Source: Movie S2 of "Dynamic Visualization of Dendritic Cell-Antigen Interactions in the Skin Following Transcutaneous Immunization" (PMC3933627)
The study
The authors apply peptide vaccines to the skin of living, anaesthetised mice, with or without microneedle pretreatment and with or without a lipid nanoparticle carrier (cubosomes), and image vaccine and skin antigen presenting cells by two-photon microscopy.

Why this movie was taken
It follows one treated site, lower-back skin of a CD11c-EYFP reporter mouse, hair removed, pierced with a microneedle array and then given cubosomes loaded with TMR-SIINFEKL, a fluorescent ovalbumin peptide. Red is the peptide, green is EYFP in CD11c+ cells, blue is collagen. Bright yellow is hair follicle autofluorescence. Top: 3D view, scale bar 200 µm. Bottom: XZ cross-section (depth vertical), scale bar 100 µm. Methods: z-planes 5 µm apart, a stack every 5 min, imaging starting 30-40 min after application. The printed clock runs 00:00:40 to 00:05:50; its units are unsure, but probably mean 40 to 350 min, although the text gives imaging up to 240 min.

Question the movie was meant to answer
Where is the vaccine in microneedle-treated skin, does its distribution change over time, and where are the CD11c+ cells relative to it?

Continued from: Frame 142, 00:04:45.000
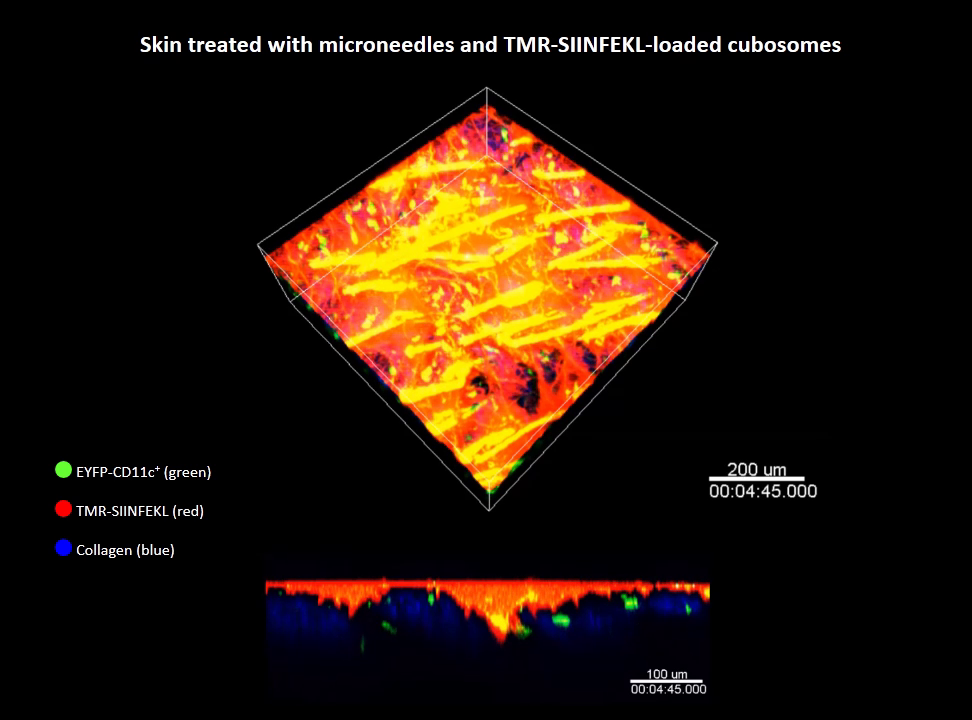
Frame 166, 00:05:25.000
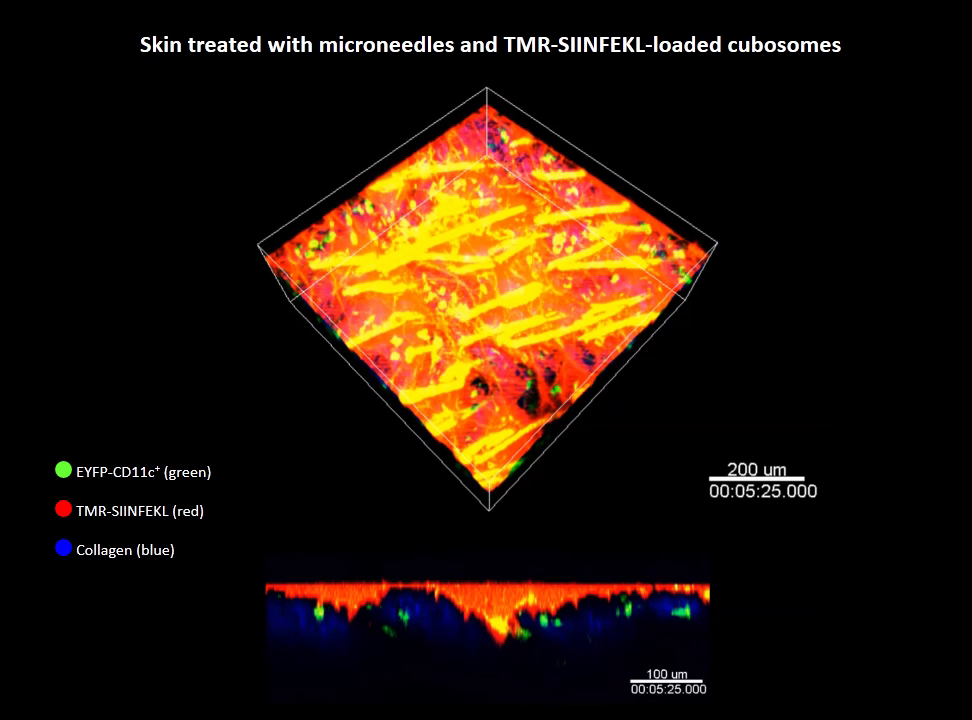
The peptide depot holds its plateau while CD11c+ cells keep rearranging around it. The funnel keeps its sharp edge and its tip roughly 85 µm below the film top, with no collagen halo, so retention still dominates any detectable spread.

The CD11c+ profile beyond the funnel's hair-side edge stretches and, around 00:04:55, gives way to a larger piece about 20 µm closer to the peptide and a smaller one near the old place. The larger piece sits where a profile lay before 00:03:40, and from 00:05:10 the two positions are mostly occupied together. Two neighbours sharing this spot fit this as well as one cell shuttling back and forth, and neither reading shows a net approach.

Beneath the film between the pools, a CD11c+ profile enlarges by 00:04:55, then gives way by 00:05:05 to one some 50 µm farther from the funnel. Both are visible together at 00:05:00, so they are different cells rather than one crawling cell. Another brightens under the second pool from 00:05:20, with no visible approach path. Cells thus lie within reach of antigen, but recruitment and uptake remain unshown.

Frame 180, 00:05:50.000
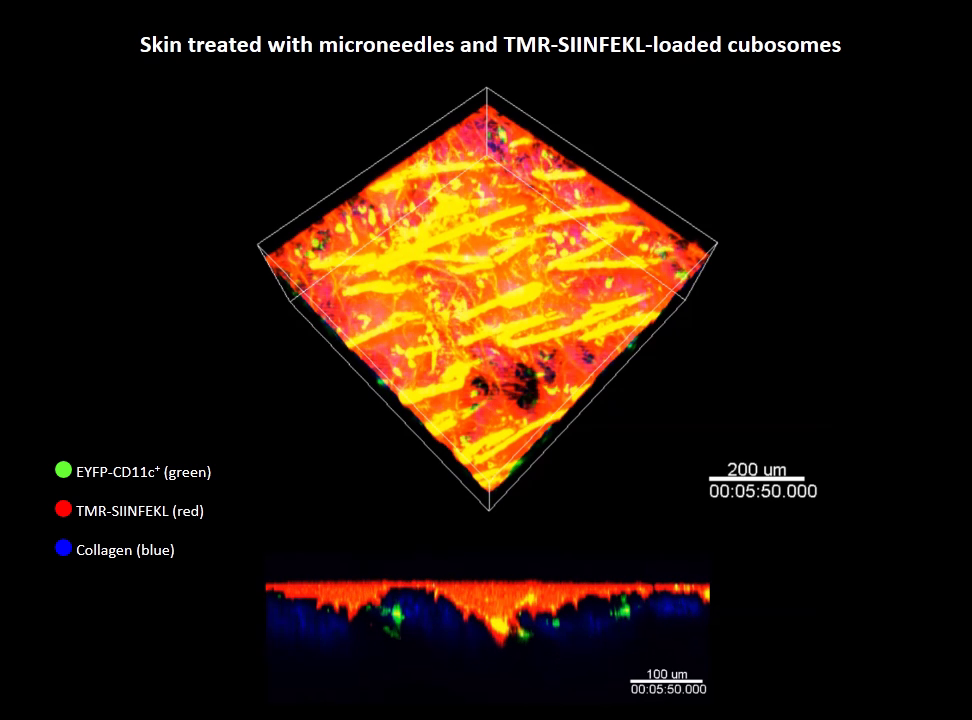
The peptide depot ends the movie as a retained reservoir, while CD11c+ cells keep exchanging places around it. The funnel holds its sharp edge and its tip nearly 90 µm below the film top, still with no collagen halo.

The CD11c+ profile between the pools brightens and enlarges by 00:05:35, shifting about 10 µm away from the funnel, then stays. Under the second pool, the recently brightened profile persists until 00:05:40, when another lies some 40 µm deeper; only the deeper one remains at 00:05:45, and neither at 00:05:50. Because both appear together, different cells crossing the section fit better than one antigen-loaded cell descending. The outermost landmark profile, in place since the start, fades by 00:05:40, whereas the group beyond the hair persists. The pair beside the funnel shrinks to one small profile, while the profile at the tip persists in its fixed place.

Peptide has thus been kept within tens of micrometres of antigen presenting cells, but this movie shows neither recruitment, uptake nor departure toward lymph nodes, and without matched unpierced or cubosome-free skin it cannot separate what piercing and formulation each contributed.

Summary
The stratum corneum confines peptide to the surface unless it is breached. CD11c+ antigen presenting cells in the living layers beneath can sample what gets through. At 00:00:40 peptide lines, but does not fill, a depression about 85 µm deep. By 00:01:05 the skin has flattened, probably settling against the coverslip, and a peptide plug about 45 µm deep remains. From 00:01:50 the film thickens, and by 00:02:40 the plug has become a funnel, with a shallower second pool to one side. After about 00:04:00 its growth nearly stops, with the tip finally nearly 90 µm below the film. Most of this deepening is skin sinking away from the flat film: between 00:01:35 and 00:05:50 the tip gains about 37 µm, the landmark profile beside it about 30 µm, and collagen under the second pool 20-25 µm. The edge against collagen stays sharp, so no broad dermal spread is detectable. CD11c+ cells lie beneath and beside the peptide. Their profiles change shape and enter or leave the section while landmarks hold their sideways places, which favours local movement over drift. No cell is tracked to the depot, and neither uptake nor departure toward lymph nodes is shown.

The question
The movie answers the question partly. Peptide lies mainly at the surface, in furrows, and in one deep funnel and a second pool about 50 µm deep. Its distribution changes: it goes from a lined pit (00:00:40) to a thin film with a plug (00:01:05), then thickens (00:02:10) to a near-plateau (00:04:00 to 00:05:50). This change is largely formulation filling the space above moving skin, not demonstrated penetration; some entry into the epidermis is possible, because the unlabelled layer between peptide and collagen also thins by roughly 5 µm under the second pool. CD11c+ cells lie mostly within tens of micrometres below the peptide. The fixed profile against the funnel tip may be a resident cell or follicle autofluorescence. Peptide masks cells in the late 3D views, and proximity does not show uptake. The movie cannot establish whether the funnel is a microneedle channel, a follicle opening or a filled skin fold. The study's close-up Movie S4, whose title mentions cubosomes but no needles, shows a peptide layer only about 14 µm thick, largely above its marked epidermis-dermis boundary, but its small field is not a matched control for either treatment.

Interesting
1. The old pit floor rises and then sinks again. The profile beside it goes from about 85 to 42 and back to 75 µm below the film, and the neighbouring hair, which had stuck up through the film, ends under about 20 µm of peptide. Formulation therefore probably refilled a reopening depression under a flat coverslip, and funnel depth overstates penetration. Confidence is fairly high for the sinking and moderate for the cause. A membrane or nuclear label would show where living epidermis begins, and an inert dextran would test passive filling.

2. CD11c+ profiles beside the funnel stretch, round up and occupy two spots about 20-25 µm apart, with no net approach. One apparent step runs at about 2.5 µm/min if the clock is in minutes, within reach of dermal dendritic cells, which averaged 3.7 µm/min in mouse ear (PMC2583051). This could be local patrolling without attraction to peptide, or two neighbours taking turns in the plane. Confidence is low. Tracking in full 3D against collagen landmarks, with peptide-free controls, would test it.

3. A few windows near the lower hairs stay largely peptide-free at 00:05:50 while their surroundings become covered. Trapped air, sebum, raised skin pressed against the cover or locally intact barrier could exclude formulation. Confidence is moderate that they persist and low about the cause. Lipid staining, reflectance imaging and repeating the application after degreasing the skin would separate these.

